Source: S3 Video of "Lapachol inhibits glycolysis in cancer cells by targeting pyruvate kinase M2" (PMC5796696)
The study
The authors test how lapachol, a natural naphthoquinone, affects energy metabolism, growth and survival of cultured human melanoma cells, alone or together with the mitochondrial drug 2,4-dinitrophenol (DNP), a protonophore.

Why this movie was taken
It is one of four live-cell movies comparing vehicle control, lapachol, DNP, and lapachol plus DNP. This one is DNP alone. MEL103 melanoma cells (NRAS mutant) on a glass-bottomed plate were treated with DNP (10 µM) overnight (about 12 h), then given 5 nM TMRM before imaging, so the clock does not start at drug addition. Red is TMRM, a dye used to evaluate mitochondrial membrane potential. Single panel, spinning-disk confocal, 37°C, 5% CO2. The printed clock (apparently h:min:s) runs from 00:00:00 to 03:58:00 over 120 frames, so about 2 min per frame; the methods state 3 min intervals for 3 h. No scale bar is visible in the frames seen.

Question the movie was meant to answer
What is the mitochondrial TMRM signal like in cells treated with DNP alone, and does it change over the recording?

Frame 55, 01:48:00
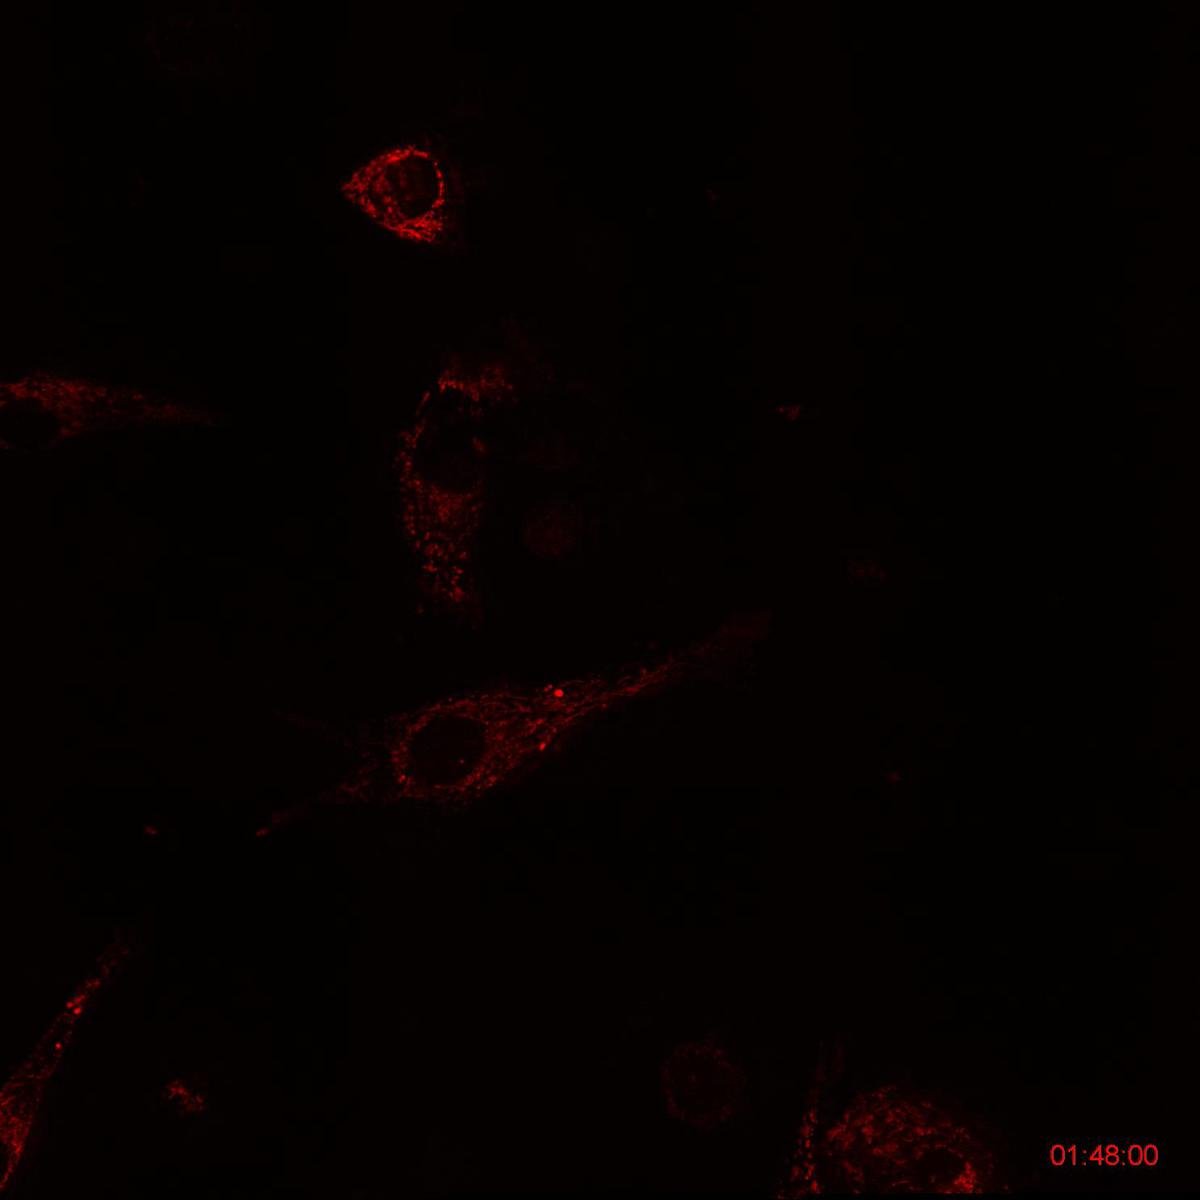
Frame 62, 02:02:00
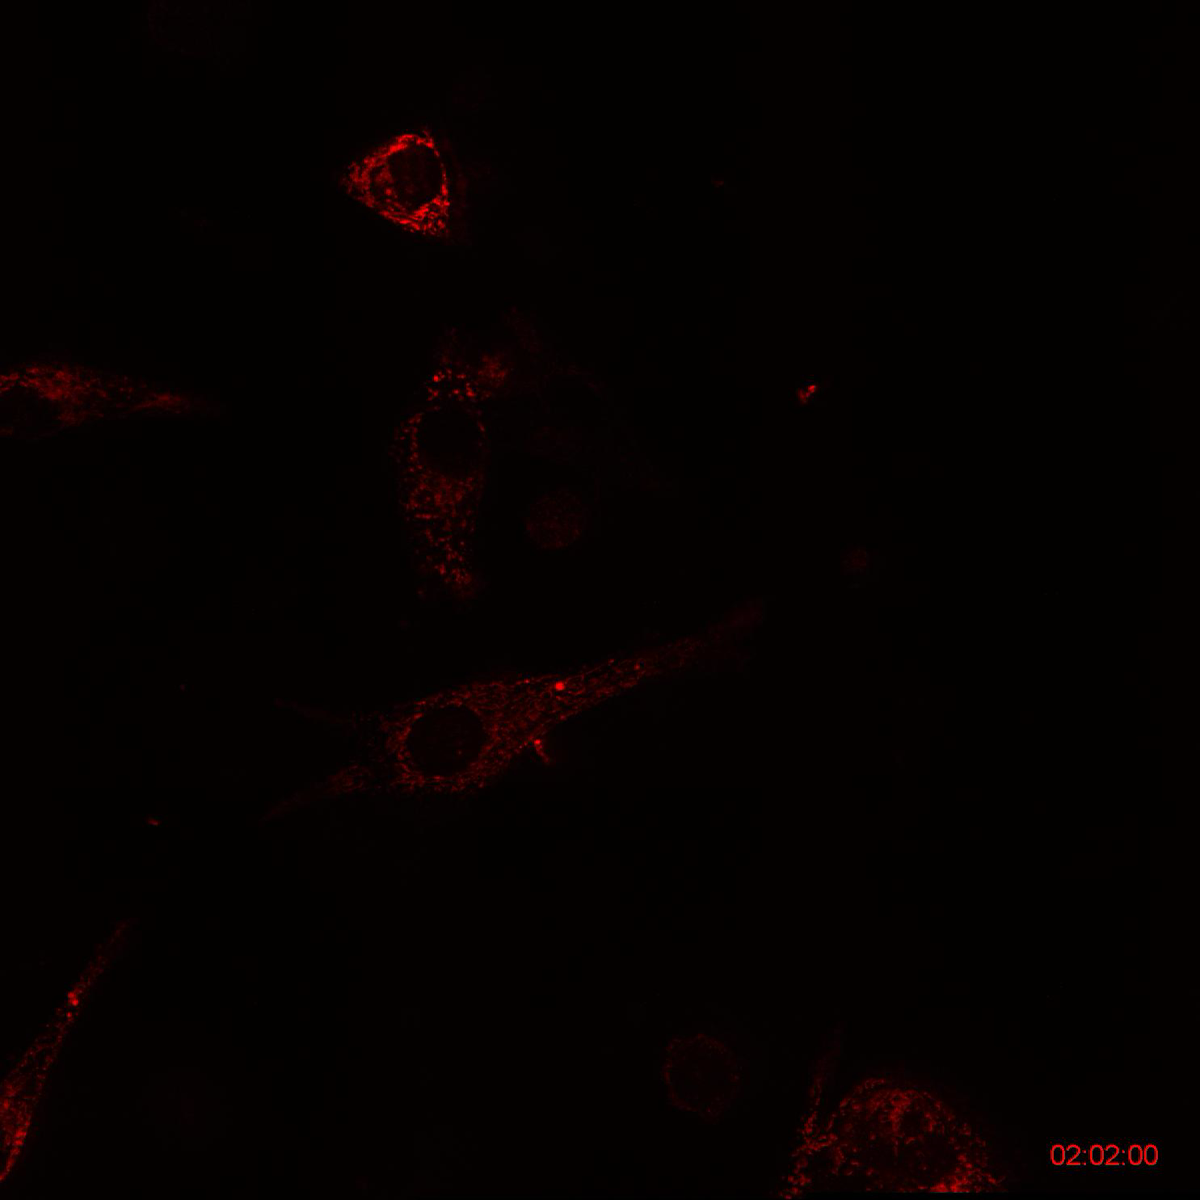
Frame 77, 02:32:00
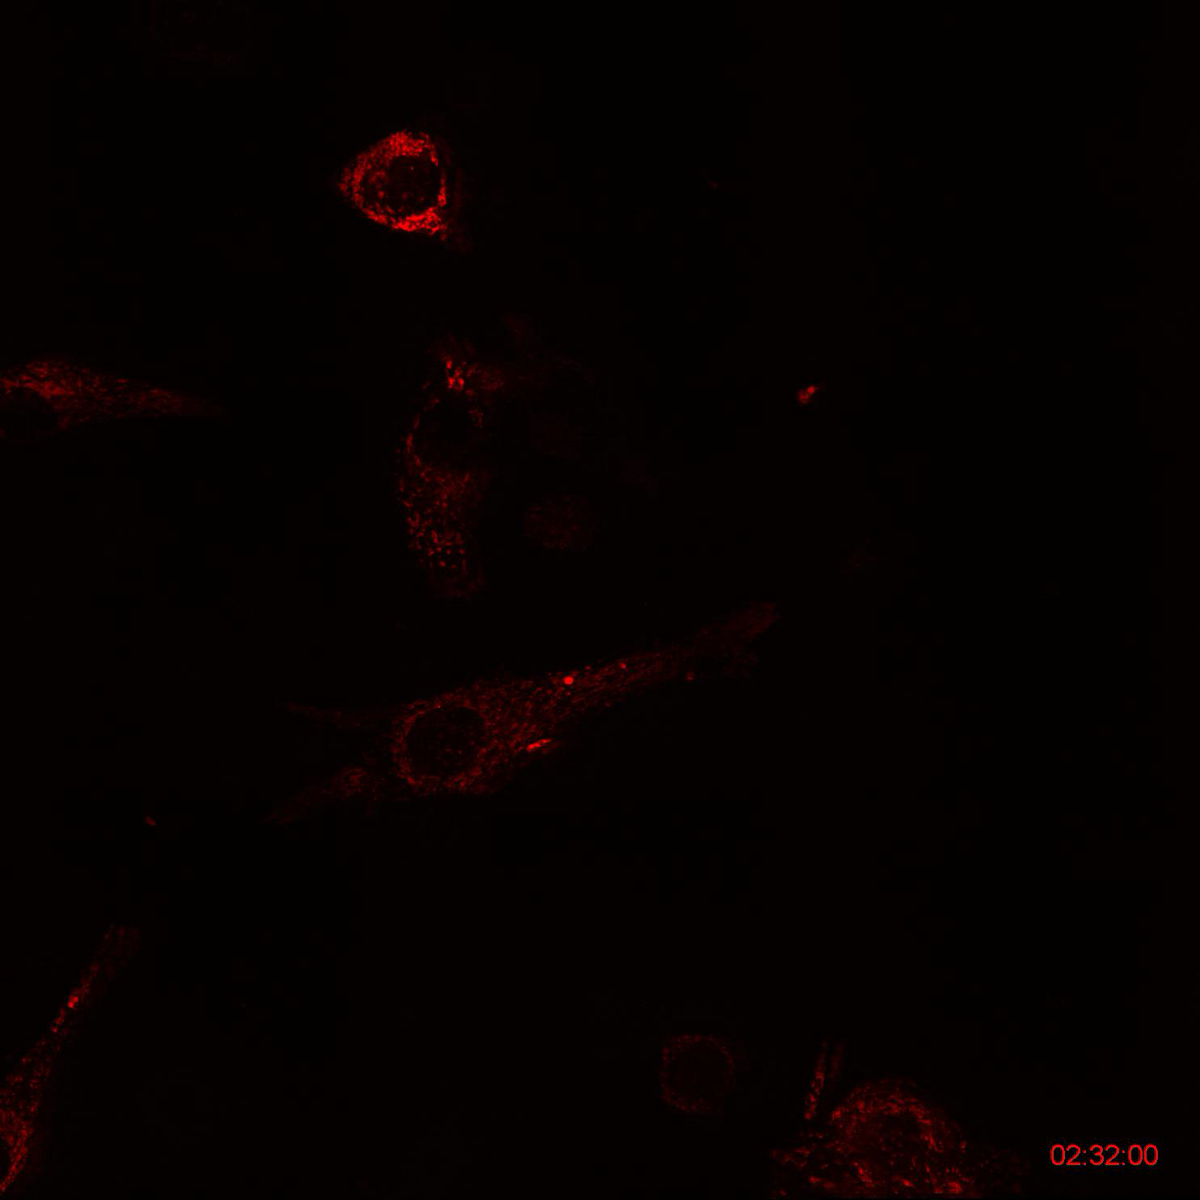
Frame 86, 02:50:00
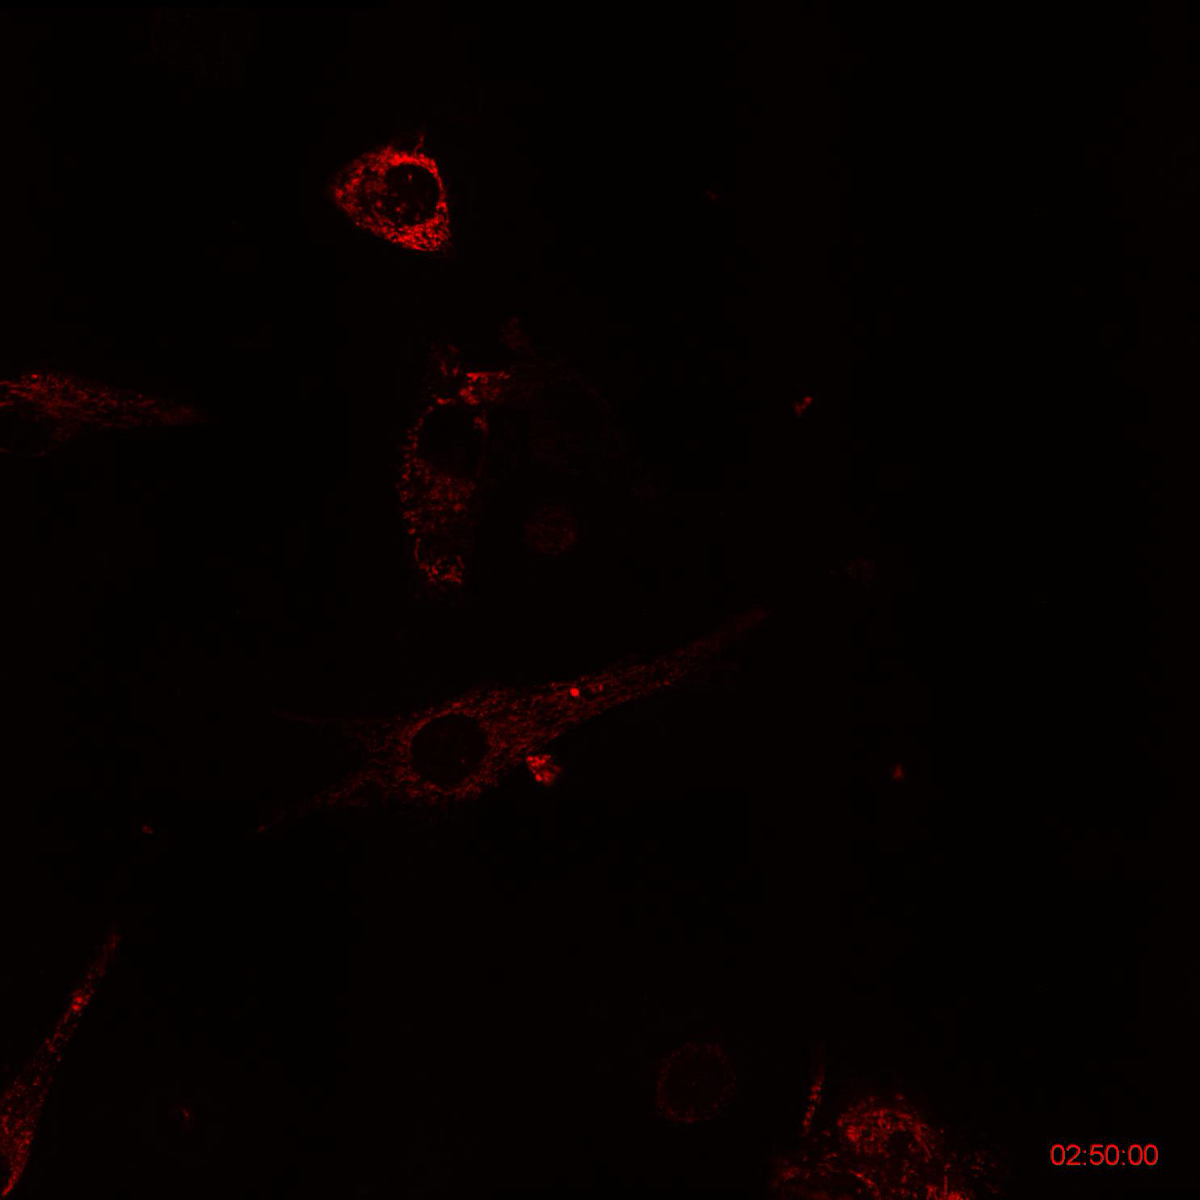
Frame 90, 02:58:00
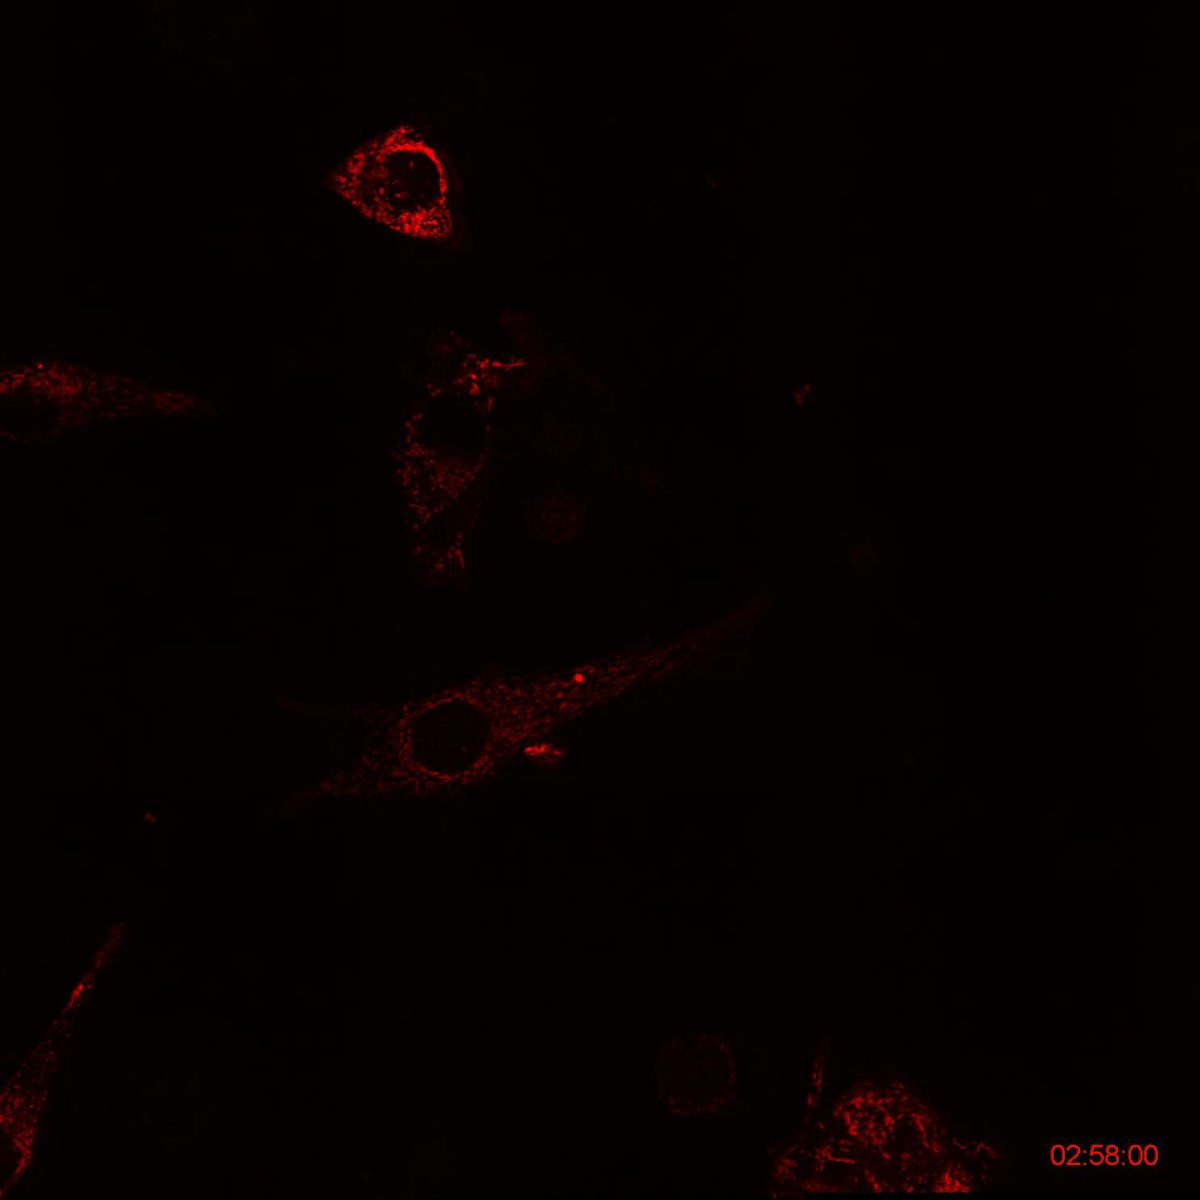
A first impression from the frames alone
A TMRM-bright spot on the cell edge becomes a streak, then a fan-shaped clump, and stays attached without joining the cell's network. Seen: a single bright spot is present from about 1:30. It gains a short streak by 2:02, is a rod lying along the edge by about 2:18-2:32, and is an irregular clump jutting past the edge at 2:42-2:50. It then lies flatter and persists as an irregular streak to 3:58. It is much brighter than the host mitochondria, which have faded. Established: TMRM collects in any negative compartment, including mitochondria inside blebs or expelled structures, and also in energised bacteria. Inference: it could be (a) mitochondria being packed into an extrusion or migrasome-like body, (b) a fragment of another cell caught on the surface, or (c) an attached bacterium elongating and dividing. The spot-to-rod-to-clump sequence allows (c), which the notes did not consider, but the lack of clear further growth after 2:50 argues against it. A uniform fade of this object along with the cell would have suggested ordinary mitochondria.

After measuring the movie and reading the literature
A bright flickering tuft on a cell's edge
One small patch on the edge of one DNP-treated melanoma cell, brighter with TMRM than the cell's own mitochondria, opened from a dot to a rod to a fan in abrupt, partly reversible steps that argue against growth, but this one dye in one plane cannot say whether it is a fold of that cell, a clinging fragment or expelled mitochondria.

What the object is cannot be established: the tests that would decide (depth, a membrane label, a mitochondrial matrix marker, a DNA dye) do not exist for this recording. It is one object on one cell.

That it is there is not in doubt. On the flank of the long spindle cell a spot rises out of the edge texture at about 1:24-1:30, becomes a rod along the edge from about 2:16, flares into a fan at 2:42-2:50, and persists as a knobbly streak with a dim skirt until 3:58. Its peak is about eight times the host's median and twice its brightest mitochondria. Two corrections to the first reader: the host had mostly faded earlier, and the 2:02 streak lasts a single frame.

That single frame suggests an extended structure was already present when it looked like a dot. Signal later steps up over frames 69-74, doubles and halves within minutes at 2:42-2:54, then stays level for an hour. Steady growth or bacterial division predicts neither reversals nor a plateau. Inference: an extended sheet, bundle or fragment was moving through a thin optical section. Focus contributes, since the object brightens when host sharpness drops (rho -0.35, 64 steps); yet host sharpness never shifts 1.7-fold while the object does five times.

Two readings are nearly tied. A fold or tuft of the cell's own margin (about 38%) fits the gradual emergence at the edge and the fixed position after frame 70. In lapachol+DNP, where the paper reports loss of mitochondrial TMRM, measured protrusion tips are still bright, but only 2 of 6 cells pass a patch criterion, and the tuft followed there fades by frame 48 without stepwise gain. A clinging fragment (about 35%) is supported by a loose fragment in the same field that settles, reaches similar brightness and flickers more than our object, 18 against 5 of 64 steps. Extruded mitochondria remain possible (about 15%); no separation is seen.

The exact sequence repeats in 0 of 3 other movies, and two of these cannot test it because their mitochondria are too bright. The paper says only that DNP cells kept their signal; Fig 6B shows these cells before the object. The nearest published cases, melanoma bodies carrying mitochondria (PMC10799373) and blebbisomes with polarised mitochondria (PMC11906356), mean that even the extrusion reading would be a new case of a known kind. No link to DNP is shown. Low interest.

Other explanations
(1) A fragment or debris stuck on the edge, tipping or unfolding: about 35%. For: a loose TMRM-bright fragment at about (800,405) moves and changes shape in frames 1-6 then stays put, reaches peak 57-236 and flickers more than the object (18 v 5 of 64 steps); the object slid about 25 px along the host early on. Against: gradual appearance, no visible approach; arrival from above not excluded.
(2) Mitochondria packed into a protrusion or extruded body: about 15%. For: bright, outside the host outline, no progressive fading after frame 90. Against: no separation seen in 75 frames; no matrix marker; bright tips also occur where mitochondrial TMRM is reported lost.
(3) Bacterium elongating and dividing: about 4%. For: the rod shape, and net gain from dot to plateau. Against: plateaus and reversals, no gain after frame 90, no rise in small free objects (21 at f1, 17 at f120; crude), penicillin/streptomycin in culture medium.
(4) Focus drift alone, over an object whose shape never changes: about 8%. For: rho -0.35 with host sharpness. Against: long rod and plateau states persist while host sharpness varies only within about 7.5-10. Focus as a contributor is likely under every reading.

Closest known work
PMC10799373 (passages opened), nearest: FEMX-I melanoma cells release 2-6 µm bodies with lipid droplets and mitochondria from retracting processes during division. Same: melanoma, mitochondria-dye-positive material at cell extremities. Differs: division, release and several markers there; none here.
PMC11906356 (passages opened): blebbisomes form with functional mitochondria, with TMRE intensity similar to cells and lost with FCCP; large oncosomes are dimmer and show a faint ring probably from plasma membrane. Differs: free bodies averaging about 9-15 µm; the faint ring also weakens a membrane-only reading of our bright object.
PMC11349668 (passages opened): review of migrasome-mediated expulsion of damaged mitochondria. Differs: damaged mitochondria in macrophages and neutrophils.
PMC3587568 (abstract only): non-mitochondrial TMRM responses at micromolar dye; here 5 nM.
Left as new: only this one object's time course under DNP, cause unknown. Seven searches found no direct match.

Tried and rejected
Continuous growth or division: disfavoured by plateaus and reversals. Saturation: minor. My first view that flicker favoured a living protrusion: withdrawn, since loose debris flickers more. My first view that focus played no part: withdrawn (rho -0.35). Automatic edge counts: uninformative, they score ordinary mitochondria in bright cells (54-77 per frame in control). The stricter per-cell tally in the DNP movie scores the host at frame 40, before the object exists, probably from the bright sphere, and misses it at 100 and 120, so it is no frequency estimate; this same weakness limits the 2 of 6 in lapachol+DNP. A neighbouring DNP cell has bright edge streaks at frames 80-92 and 120, merging with its mitochondria, not counted. Checks were mis-cropped.

